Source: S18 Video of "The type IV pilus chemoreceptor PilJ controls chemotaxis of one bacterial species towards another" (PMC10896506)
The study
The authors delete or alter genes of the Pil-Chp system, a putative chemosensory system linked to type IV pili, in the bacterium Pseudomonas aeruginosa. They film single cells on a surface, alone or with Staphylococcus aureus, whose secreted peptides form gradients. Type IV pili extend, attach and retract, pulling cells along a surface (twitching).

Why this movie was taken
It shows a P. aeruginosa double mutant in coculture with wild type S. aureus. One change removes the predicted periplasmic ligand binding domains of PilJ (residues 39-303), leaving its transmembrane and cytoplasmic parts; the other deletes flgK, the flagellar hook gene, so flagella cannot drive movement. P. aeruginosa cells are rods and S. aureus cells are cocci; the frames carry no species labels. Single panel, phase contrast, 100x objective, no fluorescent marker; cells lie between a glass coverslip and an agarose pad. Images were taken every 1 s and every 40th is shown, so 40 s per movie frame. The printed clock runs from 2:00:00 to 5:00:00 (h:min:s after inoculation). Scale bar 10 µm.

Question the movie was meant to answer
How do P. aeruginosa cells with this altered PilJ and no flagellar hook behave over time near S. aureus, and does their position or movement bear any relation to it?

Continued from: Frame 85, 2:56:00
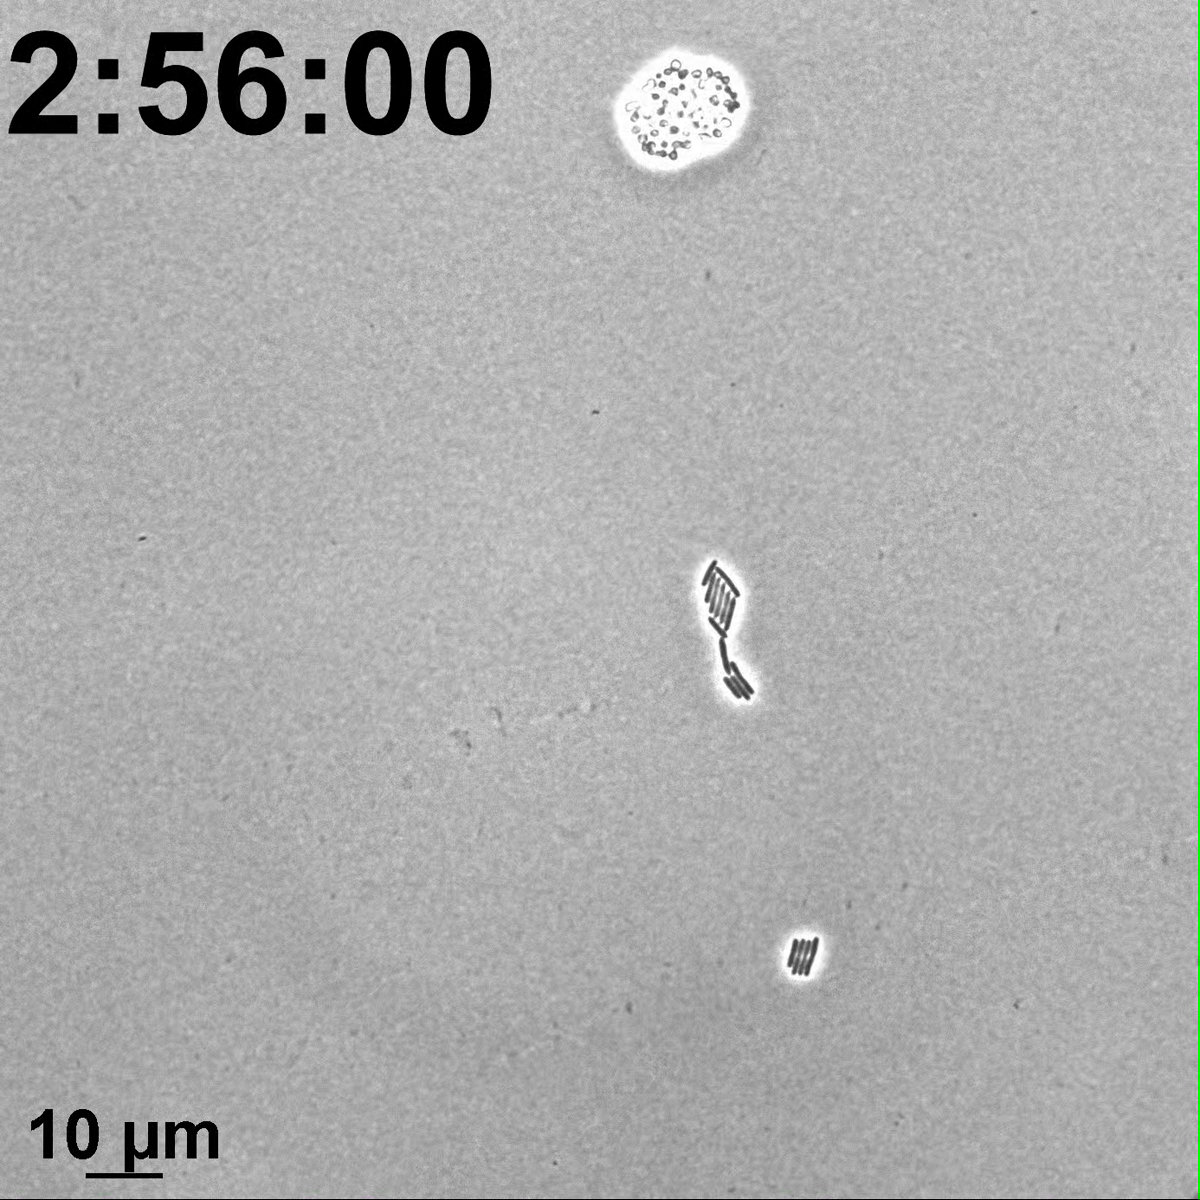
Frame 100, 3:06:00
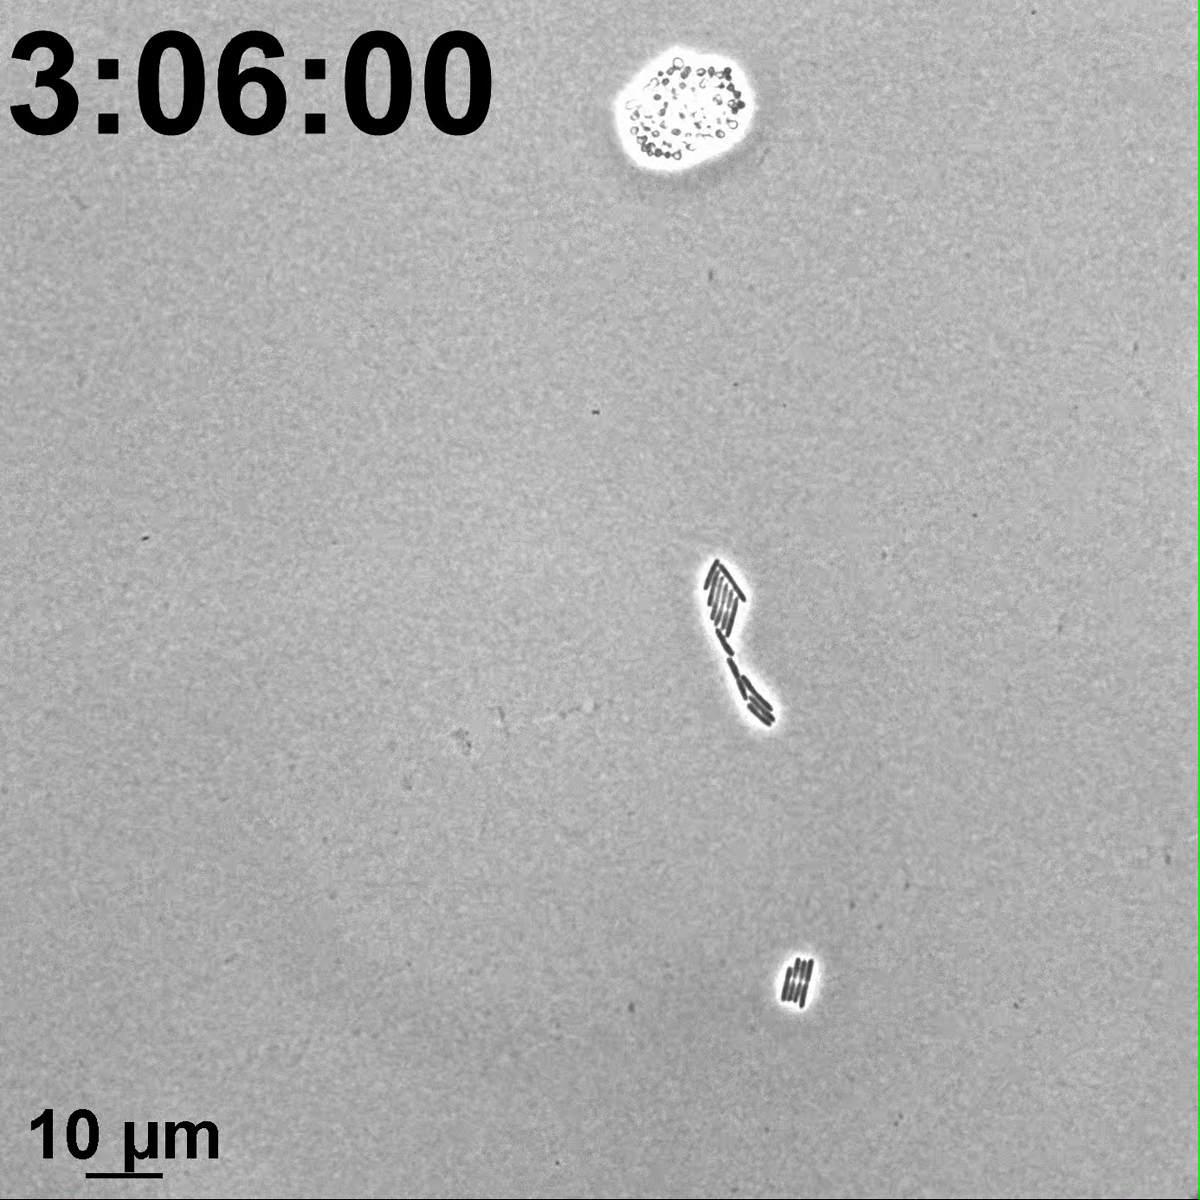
The *P. aeruginosa* mutant is moving in short episodes rather than making one sustained run. The detached raft goes about 3 µm farther from *S. aureus*, mostly by 2:59:20, then nearly stops. Its rods slide past one another into a staggered diamond by 2:57:20, then realign and stay together. Individual rods probably pull unequally through their pili while contact with their sisters keeps the raft intact.

The rods at the far end of the parent group also shift, advancing about 4 µm outward with a step between 2:59:20 and 3:01:20. A gap opens behind them, then narrows as linking rods rearrange. Growth pressure alone would not readily open a gap, so a pilus pull is likely, though growth and division add length too.

The block nearest *S. aureus* makes no clear advance, leaving about 50 µm to the slightly larger cluster. Both movements point away from the cocci, but they began at the group's far end, where open surface lies that way, so they do not establish repulsion.

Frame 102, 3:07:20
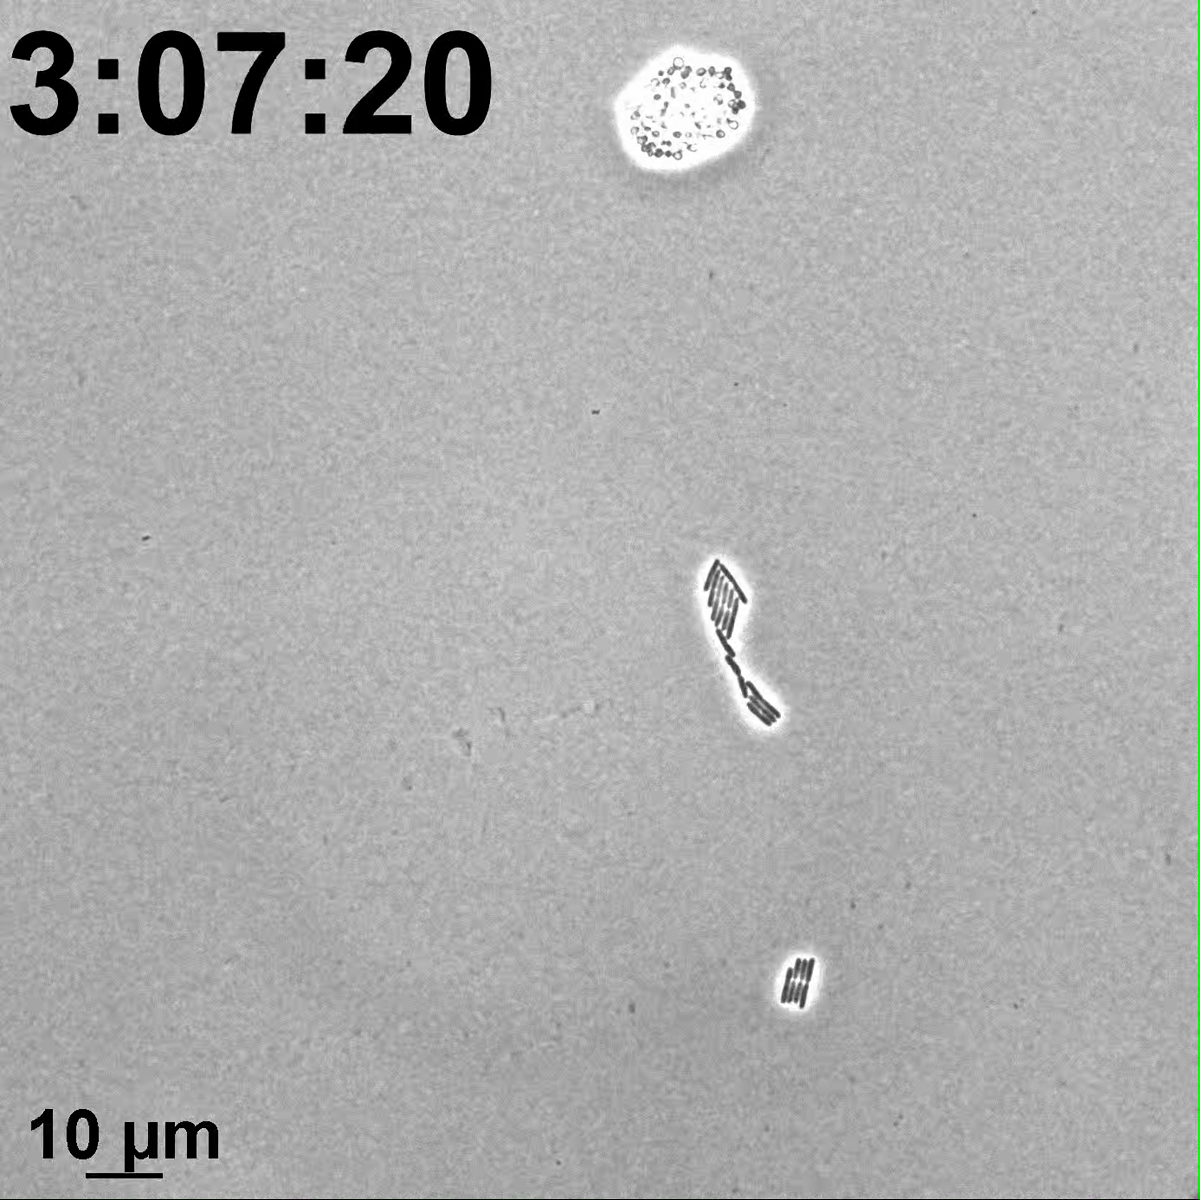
The *P. aeruginosa* rods at the parent group's far end are still shuffling against one another, but they gain no real distance. Over 80 seconds the terminal rods slide from a staggered into a more even side-by-side bundle and swing outward by less than 1 µm. The linking rods now nearly close the gap behind them, forming a thin zigzag chain. Growth is too slow to produce this rearrangement alone in so short a time, so weak pilus pulls, or release of stored contact stress, probably contribute.

The detached raft holds its place and arrangement, showing that its earlier travel was followed by a pause. The block nearest *S. aureus* and the cocci themselves do not visibly change. The movement is small and local, with no net approach to *S. aureus*, so it adds nothing for or against directional sensing.

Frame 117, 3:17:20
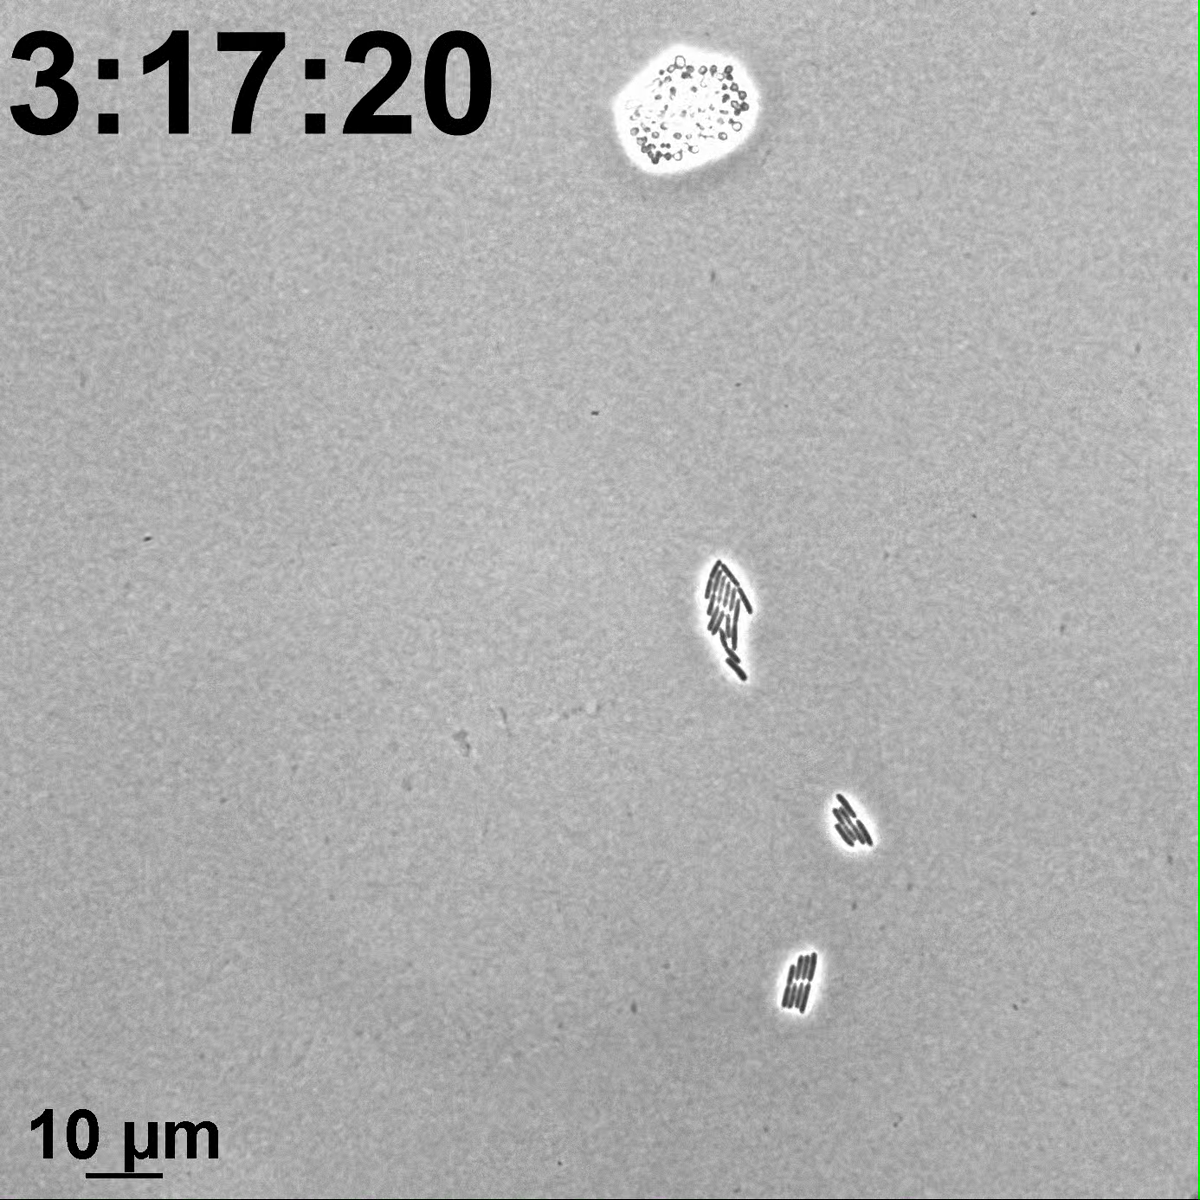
The *P. aeruginosa* mutant releases a second raft, so its motility is not a one-off. The bundle of about four or five rods at the parent group's far end breaks from the linking rods by 3:10:40, pauses, then travels away from *S. aureus* in uneven steps, gaining about 19 µm in all and about 5 µm in the last 80 seconds. As with the first raft, detached travel past still specks points to pilus retraction. The rods fan out and restagger on the way, probably because they pull unequally while still adhering to one another.

The linking rods stay behind and tuck in against the block, which keeps its place about 50 µm from the slowly enlarging *S. aureus* cluster. The first raft makes no net progress: one rod slides out around 3:14:00 and is back in line by 3:16:00.

Both rafts have now gone away from the cocci. Once free, the second could have turned but did not; persistence after leaving the group's outer end explains this as readily as repulsion.

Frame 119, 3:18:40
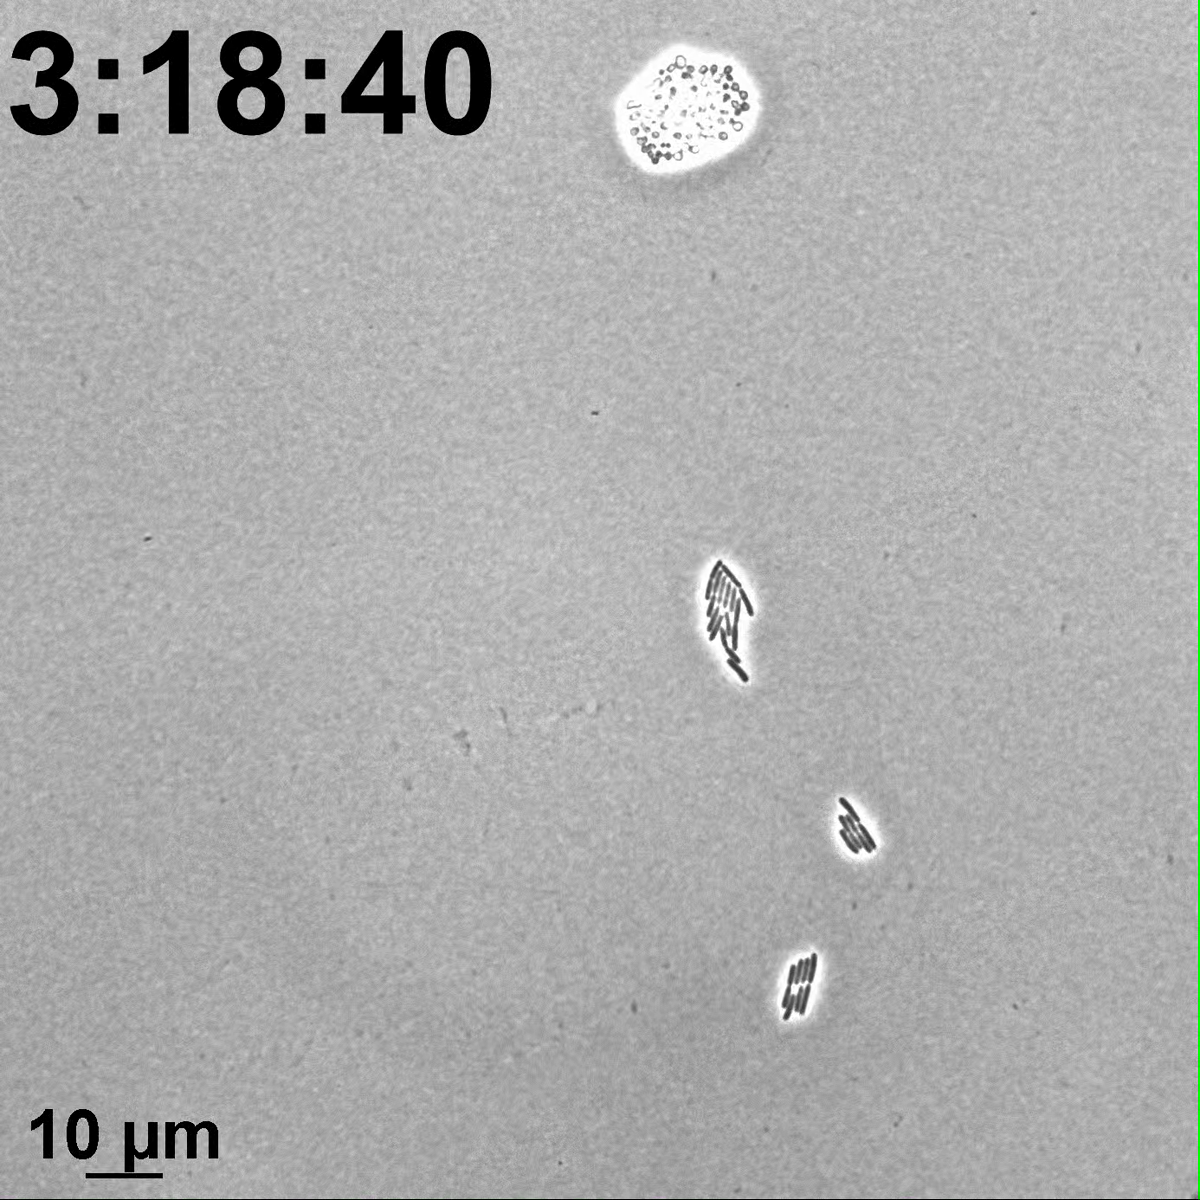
The second *P. aeruginosa* raft has slowed sharply after its run: it gains only about 1 µm farther from *S. aureus*, mostly by 3:18:00, compared with about 5 µm in the previous 80 seconds. Its rods still slide along one another, leaving one trailing toward the parent group, so pilus pulls are probably continuing but are weaker, less coordinated or opposed by contact with sisters.

In the first raft, which has not travelled lately, a single outer rod slips about 1 µm beyond its neighbours after 3:18:00, on the side away from the cocci, while the others stay put. That is too fast for growth and resembles its brief excursion around 3:14:00, suggesting one cell's pili pulled without enough force to free it or drag the raft.

The parent group and *S. aureus* cluster hardly change. These short slides follow the rods' long axes, so their outward direction says little about sensing.

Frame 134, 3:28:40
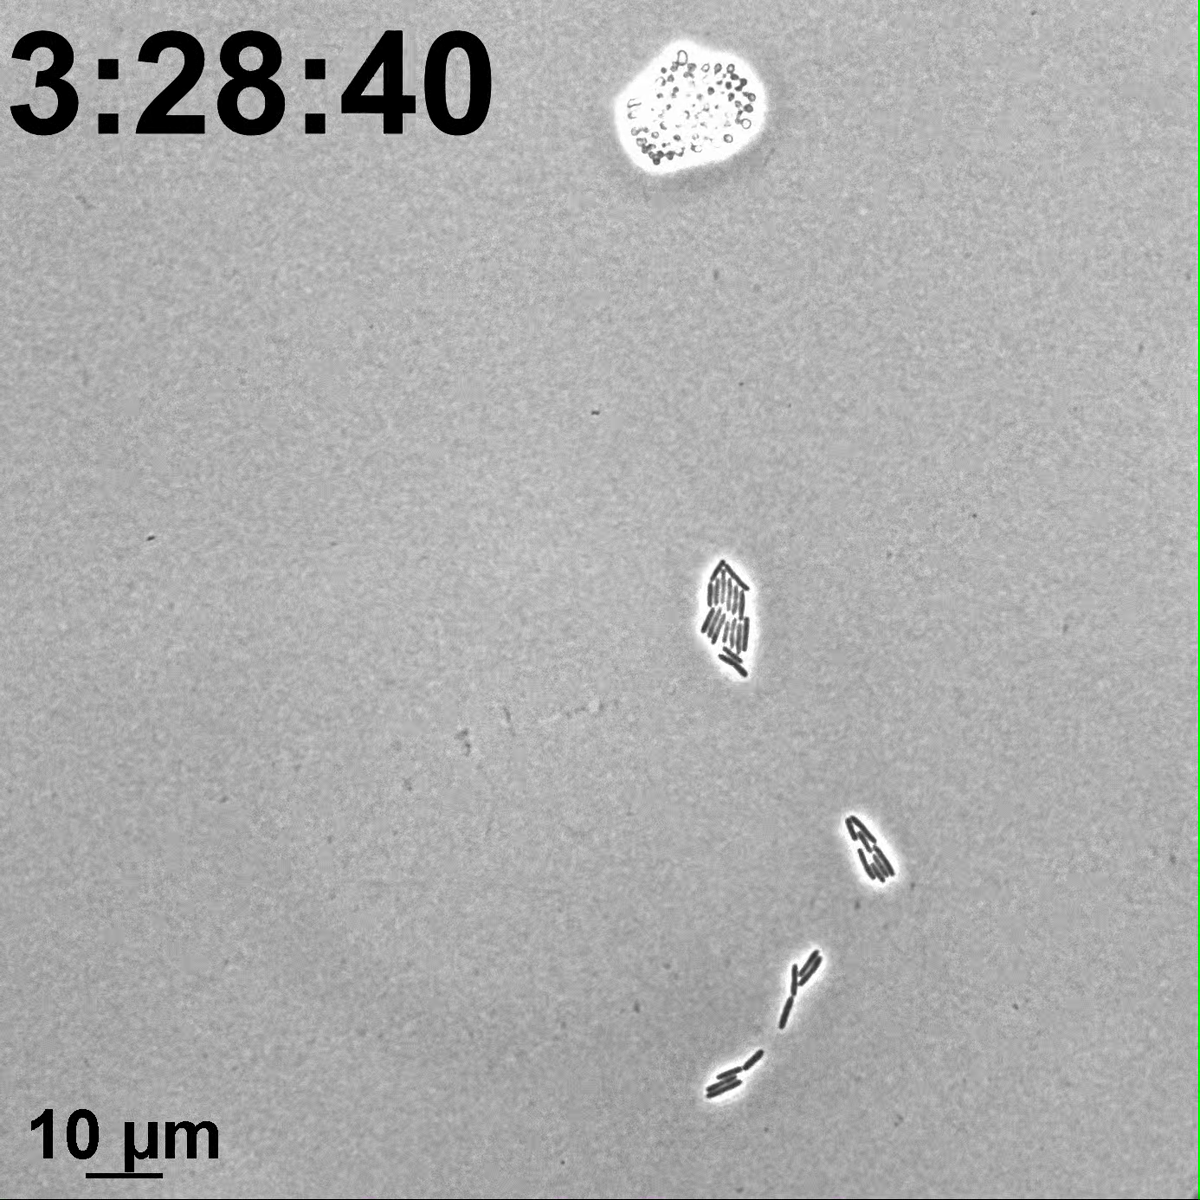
The *P. aeruginosa* mutant disperses again as the first raft splits. Its rods, now about eight and so probably doubled by division since it broke away, slide into a chain by 3:22:00. The chain stretches further until 3:25:20 and parts by 3:26:40. The front half leads about 14 µm farther from *S. aureus*, fastest before 3:24:00, then nearly stops. The rear half keeps its place, so the front was pulled out rather than the whole raft drifting. Pili probably overcame the cell-to-cell adhesion while the rear stayed anchored or pulled against them.

The second raft makes a step of a few micrometres outward, mostly between 3:20:00 and 3:22:00, then mainly restaggers. The parent rods pack into more even tiers, with new cell ends suggesting divisions, and make no advance toward the slowly growing cocci.

Every net displacement is still outward. The front rods followed the raft's long axis, however, more than 100 µm from the cocci, where any gradient is probably shallow, so the movement argues against attraction here without demonstrating repulsion.

